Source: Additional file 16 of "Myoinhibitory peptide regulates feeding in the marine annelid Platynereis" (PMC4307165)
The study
The authors ask whether myoinhibitory peptide (MIP), already known to act in larval settlement, also has a role in feeding. They map where it is expressed, knock it down with morpholinos, add synthetic peptide to the water, and score gut movements, pharynx movements, food intake and growth.

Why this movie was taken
It illustrates one of the digestive-system activities the authors score. One 6.5-day-old postlarva is seen from the dorsal side, head to the right. Fertilized eggs were injected with RNA for the calcium sensor GCaMP6 (brighter when calcium rises). The foregut contains the muscular pharynx; midgut and hindgut follow towards the tail. Top panel: grey, called DIC in the caption, although it looks like the same fluorescence image as below. Bottom panel: signal in Jet false colour, blue lowest, red highest. No peptide treatment is stated for this animal. Frame interval and scale are not given.

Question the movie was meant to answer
Where and when does the calcium signal change in the animal, and what body or gut movements, if any, accompany it?

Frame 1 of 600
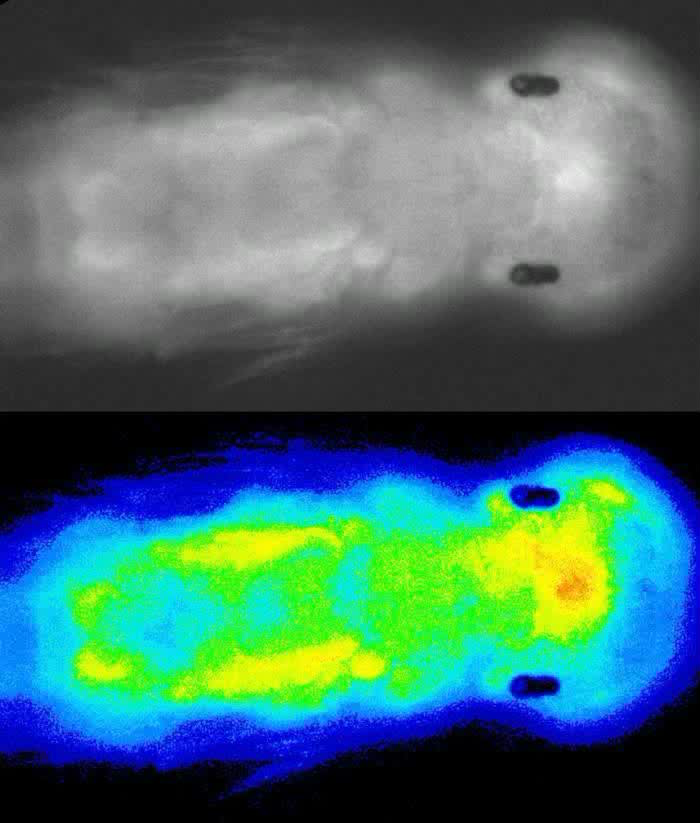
This postlarva is a young worm whose head carries the brain between the pigmented eyes, with a muscular pharynx in the foregut behind it and then the midgut and hindgut. In muscle generally, excitation raises cytosolic calcium, which triggers contraction; pharynx muscle can thrust or pull back the feeding apparatus, and waves of contraction along the gut wall can move its contents. Calcium also rises in active neurons and some epithelia, so a signal need not mean muscle. MIP-expressing neurons are candidates for controlling these movements, but no peptide is stated here, so this animal probably shows spontaneous activity.

GCaMP6 came from injected RNA, so many tissues should carry it, and brightness in one frame mixes calcium with sensor amount, tissue thickness and autofluorescence. The animal lies extended, with chaetae splayed along its flanks. Signal is strongest medially between the eyes, over the brain, and moderate in two elongated bands flanking the trunk midline, with smaller patches farther back. The bands may be the sides of the digestive tract or body-wall muscle; the dimmer centre between them may be gut lumen. No contraction can be judged yet. This serves as a reference: activity would appear as a change in brightness, with or without tissue displacement.

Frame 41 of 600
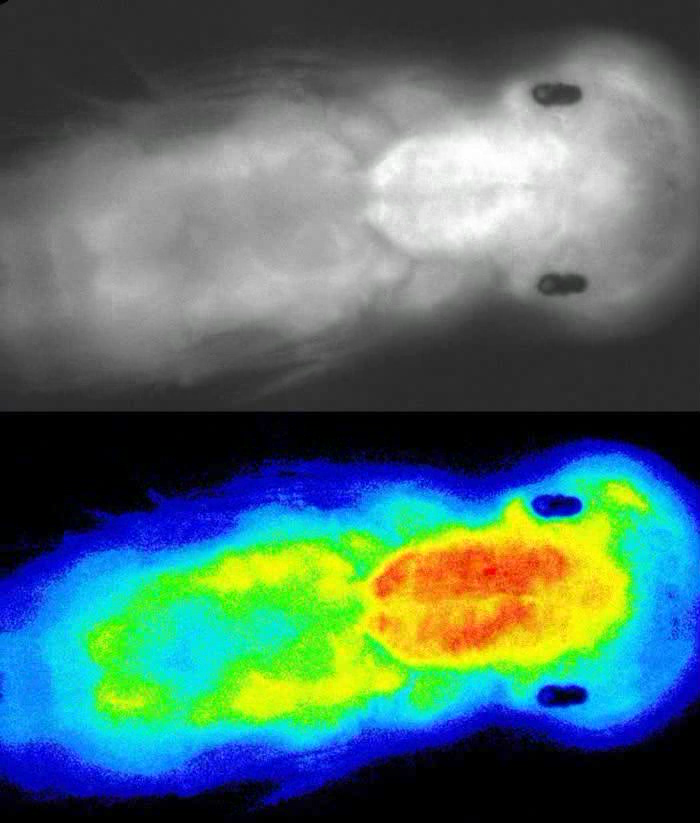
The pharynx has become active. Its GCaMP6 signal stays low through frame 25, then jumps across the whole organ between frames 26 and 30 and peaks near frame 38, so calcium climbs abruptly; by frame 41 it has only begun to ease. The two sides brighten together around a narrower, dimmer centre, probably the lumen, which shrinks to a thin midline seam by about frame 38 while the signal is still rising. Fine cross-banding during the rise suggests bundles of pharyngeal muscle, probably excited by shared motor input or by electrical coupling. Some of the sharper outline could come from the organ moving into focus.

Movement is modest so far. The head and trunk shift slightly forward, and the rear of the pharynx ends up slightly farther from the eyes, so the gap to the midgut narrows and the pharynx's rear end tapers. That fits slight retraction or elongation rather than a forward thrust, and no protrusion is visible. The bands behind the pharynx show no comparable rise, which argues against body-wide excitation; their position now makes the sides of the midgut their likelier identity.

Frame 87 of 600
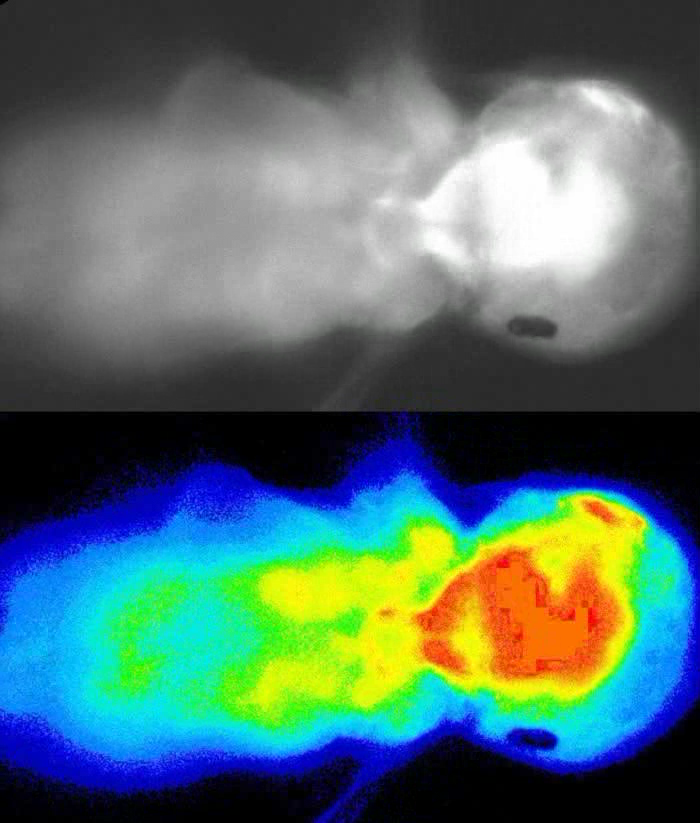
The pharynx goes through a fluctuating bout of activity rather than holding steady. Around frames 43–48 its rear rounds up and moves forward, while GCaMP6 signal falls there and rises sharply farther forward, between the eyes. The rear then slips back and tapers, and signal returns along both sides from about frame 59. This sequence fits muscle groups contracting and relaxing in turn, though focus may contribute.

A whole-body movement follows at about frame 65: the head rolls, carrying the right eye toward its margin and the left eye over the pharynx, where it defocuses and makes a notch. The head rebounds briefly near frame 73, then rolls again and is still turning at 87. Parapodia flare and the neck narrows, so body-wall muscles have probably contracted. The pharynx's rear slides toward the head by about a third of the eye spacing while its visible front hardly advances, then starts to slip back after about frame 80. Another movie of this study labels a similar forward slide with a narrowed neck “extension of pharynx”, so this is probably protraction as well as shortening; the tip lies under the head and cannot be seen.

Signal across the pharynx is now stronger and partly saturated; more calcium is likely, but compaction and rotation add brightness, as they may for the patch at the head's left edge. The midgut shows no comparable rise.

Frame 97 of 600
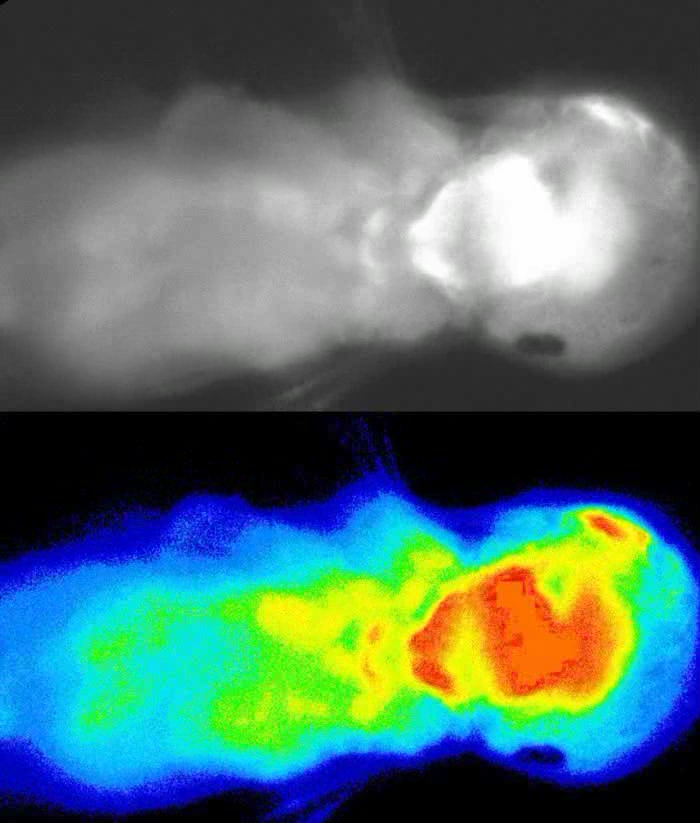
The pharynx stays strongly active while its rear end changes shape. GCaMP6 signal remains near saturation in the front mass, so this is sustained calcium elevation and a small further rise there would be hidden. The split, tapered rear becomes a blunt, bright rim and slips tailward relative to the right eye, so the earlier forward shift is partly reversing. A dimmer strip between rim and front mass becomes clearer, probably because the muscle groups on either side differ in calcium or separate as the organ slides back; a focus change could contribute.

Just behind the pharynx, a curved band sharpens and brightens. Another movie of this study marks a sphincter muscle at this foregut–midgut boundary, so the sphincter may be contracting here, but focus could also explain the change.

The trunk swings gradually toward the animal's right and the chaetae sweep back, so the body-wall and parapodial muscles are changing posture. The right midgut side dims slightly, more likely from this movement than a calcium drop; no midgut wave appears.

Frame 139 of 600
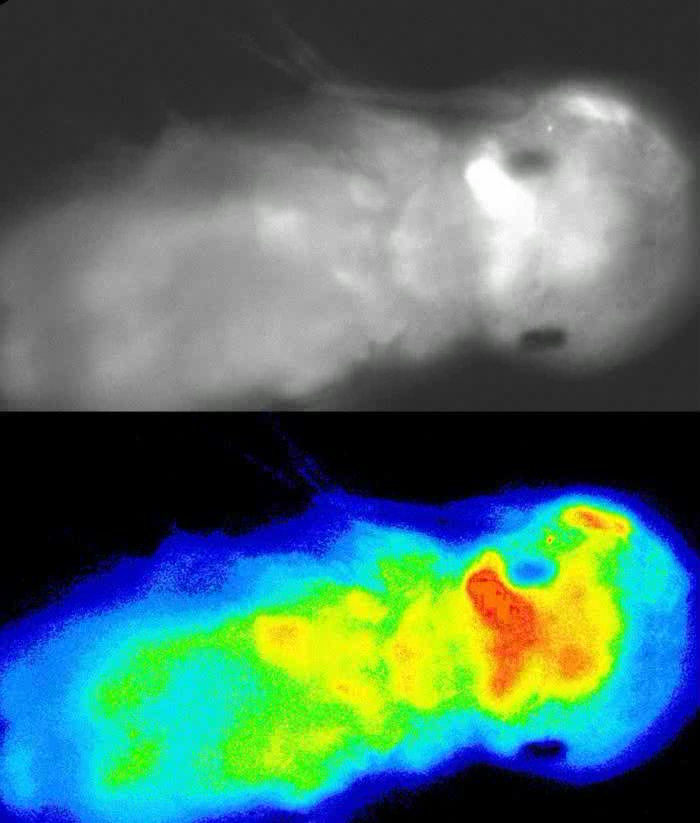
The pharynx is coming off its plateau, starting at its rear. The rear rim first slips tailward, through about frame 111, while its GCaMP6 signal stays high. The rear then dims sharply between frames 118 and 132, with little further displacement. Calcium there has probably fallen as the motor drive eased and muscle cells pumped calcium out of the cytosol. The rear outline remains visible and the midgut does not dim in parallel, so focus or illumination cannot easily explain the whole drop.

The front of the pharynx also weakens, but an oblique band behind the left eye stays strong. This uneven decay supports separately controlled muscle groups. The curved band at the position of the sphincter peaks near frame 110 and then fades with the pharynx, and no wave passes into the midgut.

The head partly rolls back, revealing the left eye and confirming that it made the notch. The patch at the head's left edge stays bright as the pharynx dims, so it is probably a separate source. The trunk keeps swinging toward the animal's right. The left front of the midgut brightens by several per cent around frames 100–112 and stays brighter, which the turning trunk probably explains, though a local calcium rise there cannot be excluded.

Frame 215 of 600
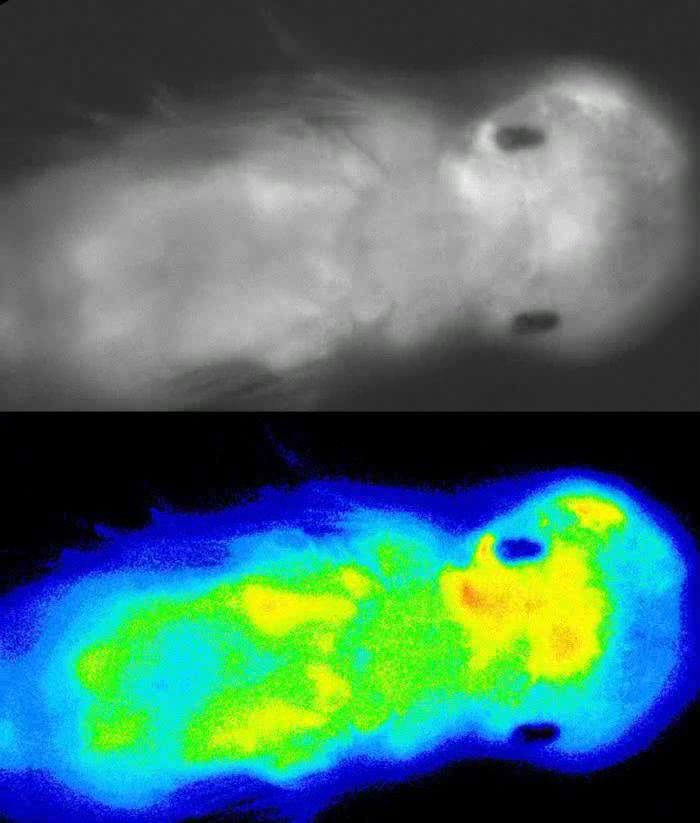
The pharynx keeps relaxing as its long bout of activity winds down. GCaMP6 signal in the oblique band retreats from the midline toward a small spot behind the left eye, and this fall takes most of the interval, far slower than the initial rise. Calcium is probably being cleared while the motor drive fades unevenly, with the left rear muscle group last to recover. The band's rear end slips slightly tailward relative to both eyes, consistent with lengthening or retraction. Signal remaining between the eyes may be partly brain, which was already bright there at the start.

The body-wall muscles also give up much of their twisted posture: the head slowly rolls back until both eyes are clear, though it remains slightly tilted, and the trunk swings back toward the animal's left. The two midgut bands become more even as the left one dims and the right one brightens, supporting movement as the cause of their earlier difference. No wave travels along the midgut. The patch at the head's left edge dims too, perhaps because of the roll, which weakens my case that it is independent of the pharynx.

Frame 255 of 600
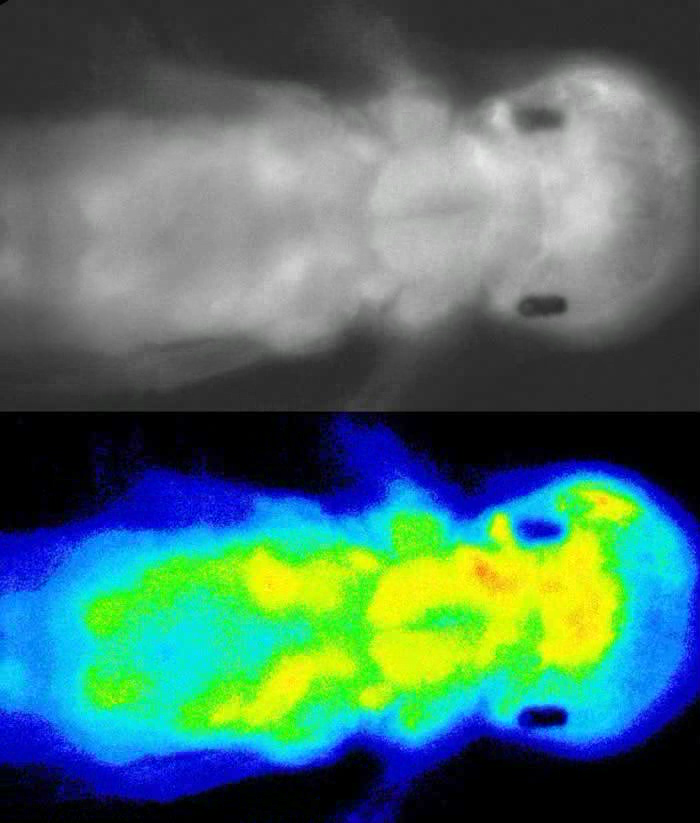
The pharynx fires again, in a shorter bout with a clearer lumen movement. Between frames 233 and 236, GCaMP6 signal jumps along both sides together, as abruptly as the first rise but to a much lower level, while an oval dim centre opens between them. The centre becomes dimmer than the tissue seen there at rest, which brighter walls alone could not cause, so the lumen has probably opened; this supports reading the earlier midline seam as the lumen closed. Radial muscle fibres could pull it open, as in the C. elegans pharynx (PMC4791602), perhaps drawing in water; their identity here is a guess, and no ingestion is visible.

The lumen then narrows to about half its width between frames 238 and 246 while the wall signal is still near its peak, so closing is not simply relaxation. A second muscle group, such as circular fibres, may squeeze it shut. Only afterwards does the signal decline, staying above its resting level at 255. The pharynx does not slide toward the eyes. The left front remains strongest, where activity lingered before.

The patch at the head's left edge shows no matching jump, strengthening the case that it is separate. As the pharyngeal signal falls, the trunk straightens and the front parapodia spread outward. No midgut wave follows.

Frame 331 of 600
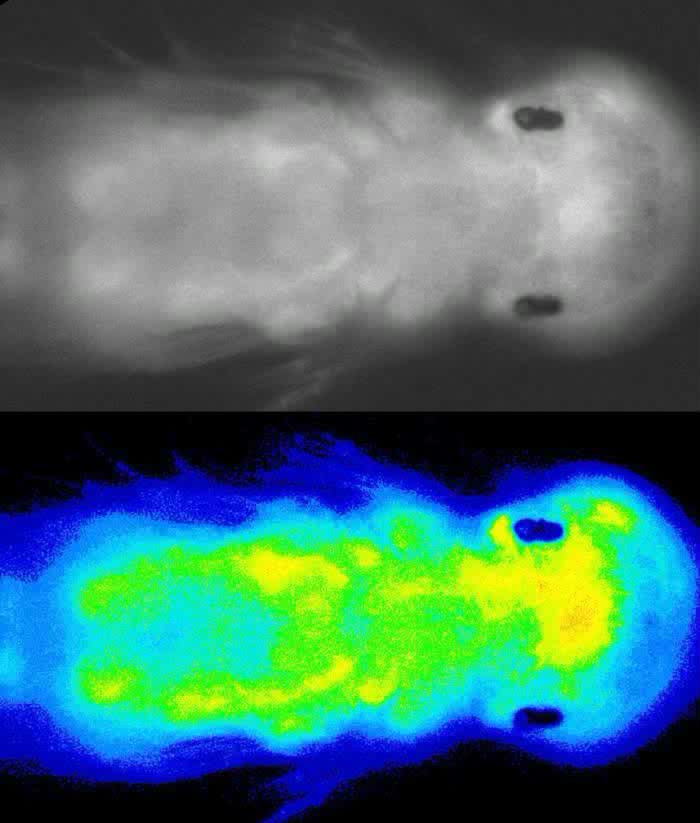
The pharynx finishes relaxing and returns close to rest. GCaMP6 signal falls along both sides, mostly before frame 293, then levels off, with the left front again the last to fade. Its slit-like lumen shrinks and is hard to see by frame 306, and its rear settles slightly tailward. Calcium clearance with lengthening fits the end of motor drive. Signal between the eyes persists without the pharynx, supporting a brain contribution.

The body wall relaxes or changes posture at the same time: the front parapodia, spread earlier, sweep back along the trunk by about frame 293.

The front of the midgut also changes shape. Around frames 280–293 its right band shifts from oblique to nearly lengthwise, nearer the flank, and moderate signal fills the space between the bands. The midgut may be widening as the pharynx settles against it, but the sharper eyes show that focus or tilt also changed. No travelling wave follows, so peristalsis is not shown.

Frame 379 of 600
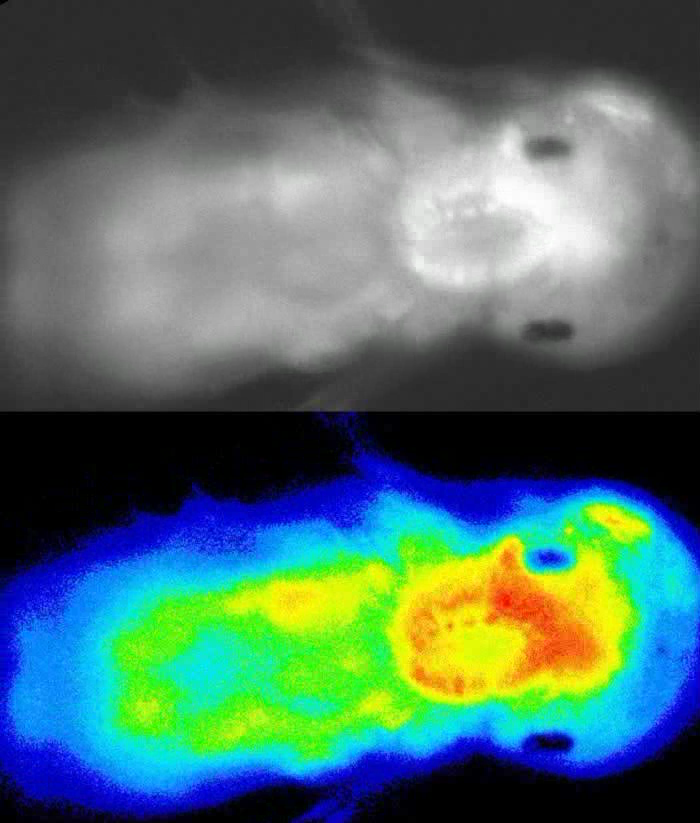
The pharynx fires a third time, after a quiet stretch that shows it resting between bouts rather than simply running down. GCaMP6 signal stays low through frame 373, when only the gap to the midgut has widened slightly, then jumps between about frames 374 and 378. A bright wall now encloses an oval centre that is dimmer than the wall. Unlike in the second bout, the centre itself brightens above rest, so the lumen may have opened, but brighter walls alone could also give this picture. Beads in the rear and left walls are probably muscle bundles seen end-on, and the left front is again strongest.

The body wall joins in this time: the trunk swings toward the animal's right, the left front chaetae splay outward, and the rear of the midgut moves closer to the eyes. Longitudinal muscles have probably shortened and bent the body, though blurred eyes show that tilt or focus changed too. Pharynx and trunk may share a motor command, but the second bout began without such a jerk, so they are not locked together. The midgut shows no matching rise or wave.

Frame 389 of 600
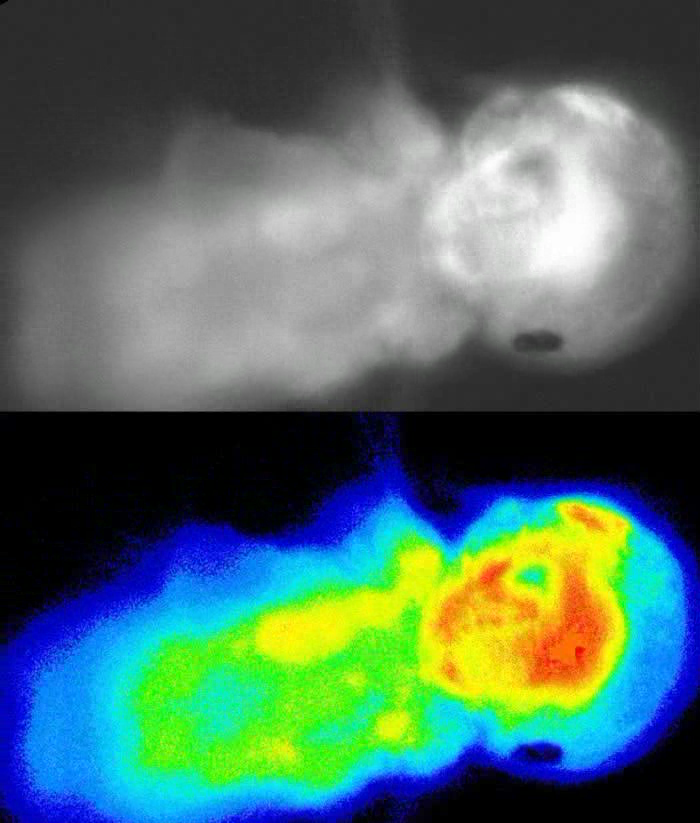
The body wall now twists sharply while the pharynx stays active, repeating the sequence of the first bout: pharyngeal calcium rises first and the large twist follows. Posture changes little until frame 382. The head then rolls abruptly by 384 and more slowly afterward, carrying the left eye over the pharynx and the right eye toward its margin. The neck pinches in, the left front parapodium rises and the trunk swings farther toward the animal's right. Uneven contraction of body-wall muscles probably drives this.

The pharynx's rear slides toward the eyes again, by about a third of the eye spacing since frame 378, while its visible front barely advances, so the part in view looks shorter and rounder. The match with the first bout and with the movement labelled extension elsewhere in this study makes forward protraction under the head probable; the tip is hidden, so no protrusion can be seen. The open lumen is harder to see, through closure or tilt. GCaMP6 signal peaks nearer the front midline, which fits the organ moving forward, but rotation and the overlying eye could shift that peak too.

Small spots brighten beside the narrowed neck, probably partly from compacted tissue. The midgut is carried along without a matching rise or wave.

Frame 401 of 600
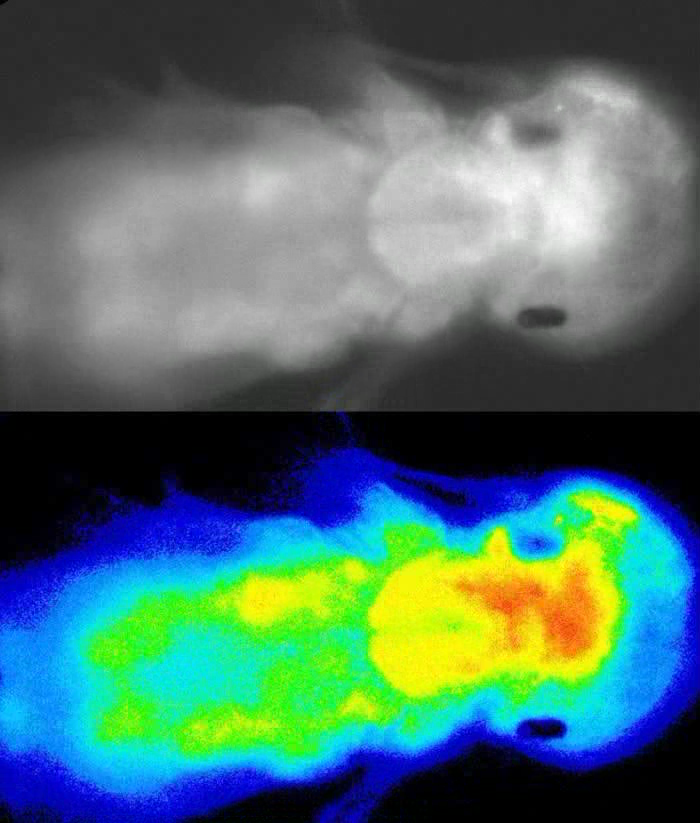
The body wall releases its twist while the pharynx slides back and begins to relax from the rear. GCaMP6 signal in the rear pharynx is already falling by frame 393, when the head has barely moved. From about frame 395 the head rolls back, returning the left eye toward its margin, and the trunk swings toward the animal's left. This untwisting comes much sooner than in the first bout, so body-wall drive was probably briefer.

The pharynx's rear slides steadily tailward relative to the right eye while its visible front stays in place, reversing the earlier forward slide; this is probably retraction with lengthening. Its two halves now meet at a thin midline seam, suggesting a nearly closed lumen. Calcium has probably dropped in the rear muscles, although unfolding also thins the tissue. Signal remains strong in the front and left front, with a likely brain contribution between the eyes.

The patch at the head's left edge dims during the roll, so its brightness partly depends on orientation. The midgut bands become more symmetrical as the trunk straightens, without a travelling wave.

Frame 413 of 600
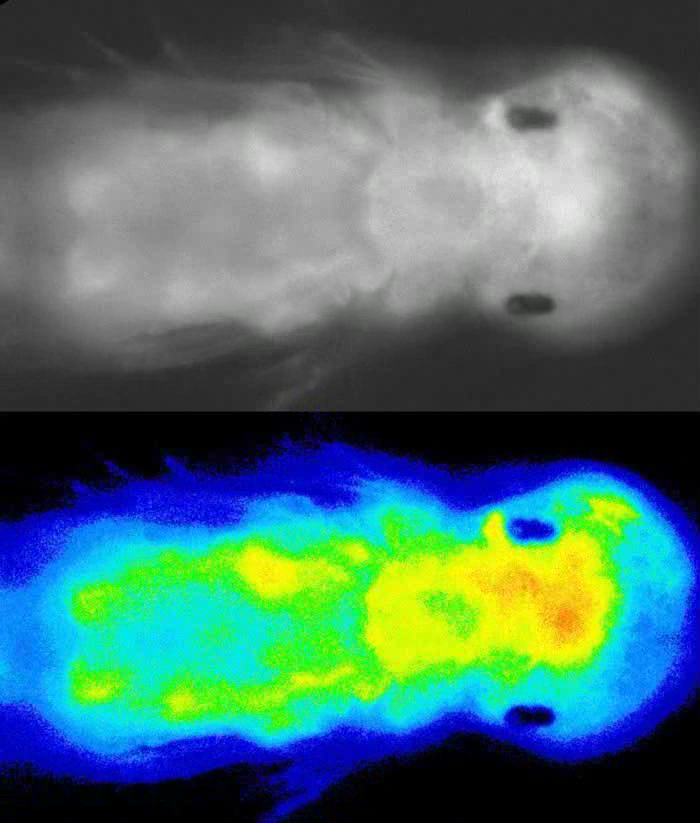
The pharynx keeps relaxing, and its calcium decline now reaches the front. GCaMP6 signal fades gradually in the left front and between the eyes, where some of the signal is probably brain, while the rear falls further. The rear no longer slips tailward relative to the right eye, so retraction has largely stopped.

The midline seam gives way to a faint oval dim centre from about frame 405. Its contrast with the wall shrinks and it never becomes dimmer than the resting tissue, unlike the oval of the second bout, so it is more likely tissue returning to its resting level, or coming into view as the head levels, than a new opening of the lumen.

The body wall finishes untwisting: both eyes become clear, the trunk swings toward the animal's left and the left front parapodium folds back. The head-edge patch dims further with the roll. The midgut bands sharpen as the trunk levels, with no travelling wave.

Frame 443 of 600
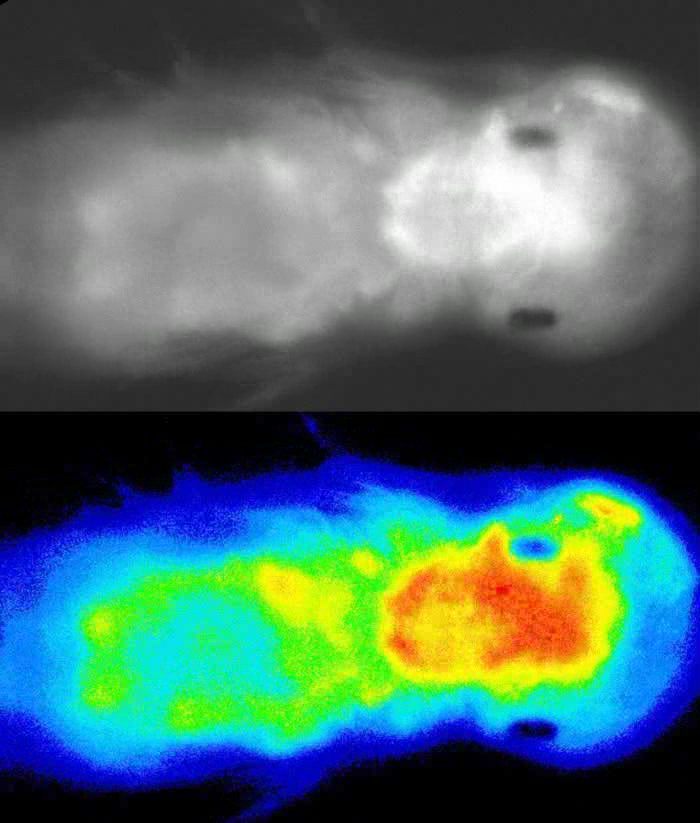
The front of the head lights up before the pharynx fires again. From about frame 413 to 425, GCaMP6 signal between the eyes climbs well above its level in earlier rests, while the pharynx's rear is still dimming and the head only finishes levelling. In the same level posture this patch was much weaker before the third bout, so calcium has probably risen there, in brain cells or in muscle at the front of the foregut; a motor command building up is one guess.

The fourth bout then starts, much sooner after the third than the third came after the second. GCaMP6 signal jumps across the pharynx between about frames 428 and 432 and spreads around the whole wall by 438. Fine bands run crosswise toward an elongated, dim centre, probably the lumen; this arrangement makes radial muscle bundles more plausible. The centre becomes less distinct by 443, through lumen narrowing or tilt.

The body wall follows only after calcium is high, as in the first and third bouts. Between 438 and 443 the left eye blurs as the head begins to roll, the trunk swings toward the animal's right, and the rears of pharynx and midgut move toward the eyes. Longitudinal muscles have probably shortened the body unevenly. The head-edge patch brightens with the tilt. The midgut rounds as the trunk shortens, but shows no travelling wave.

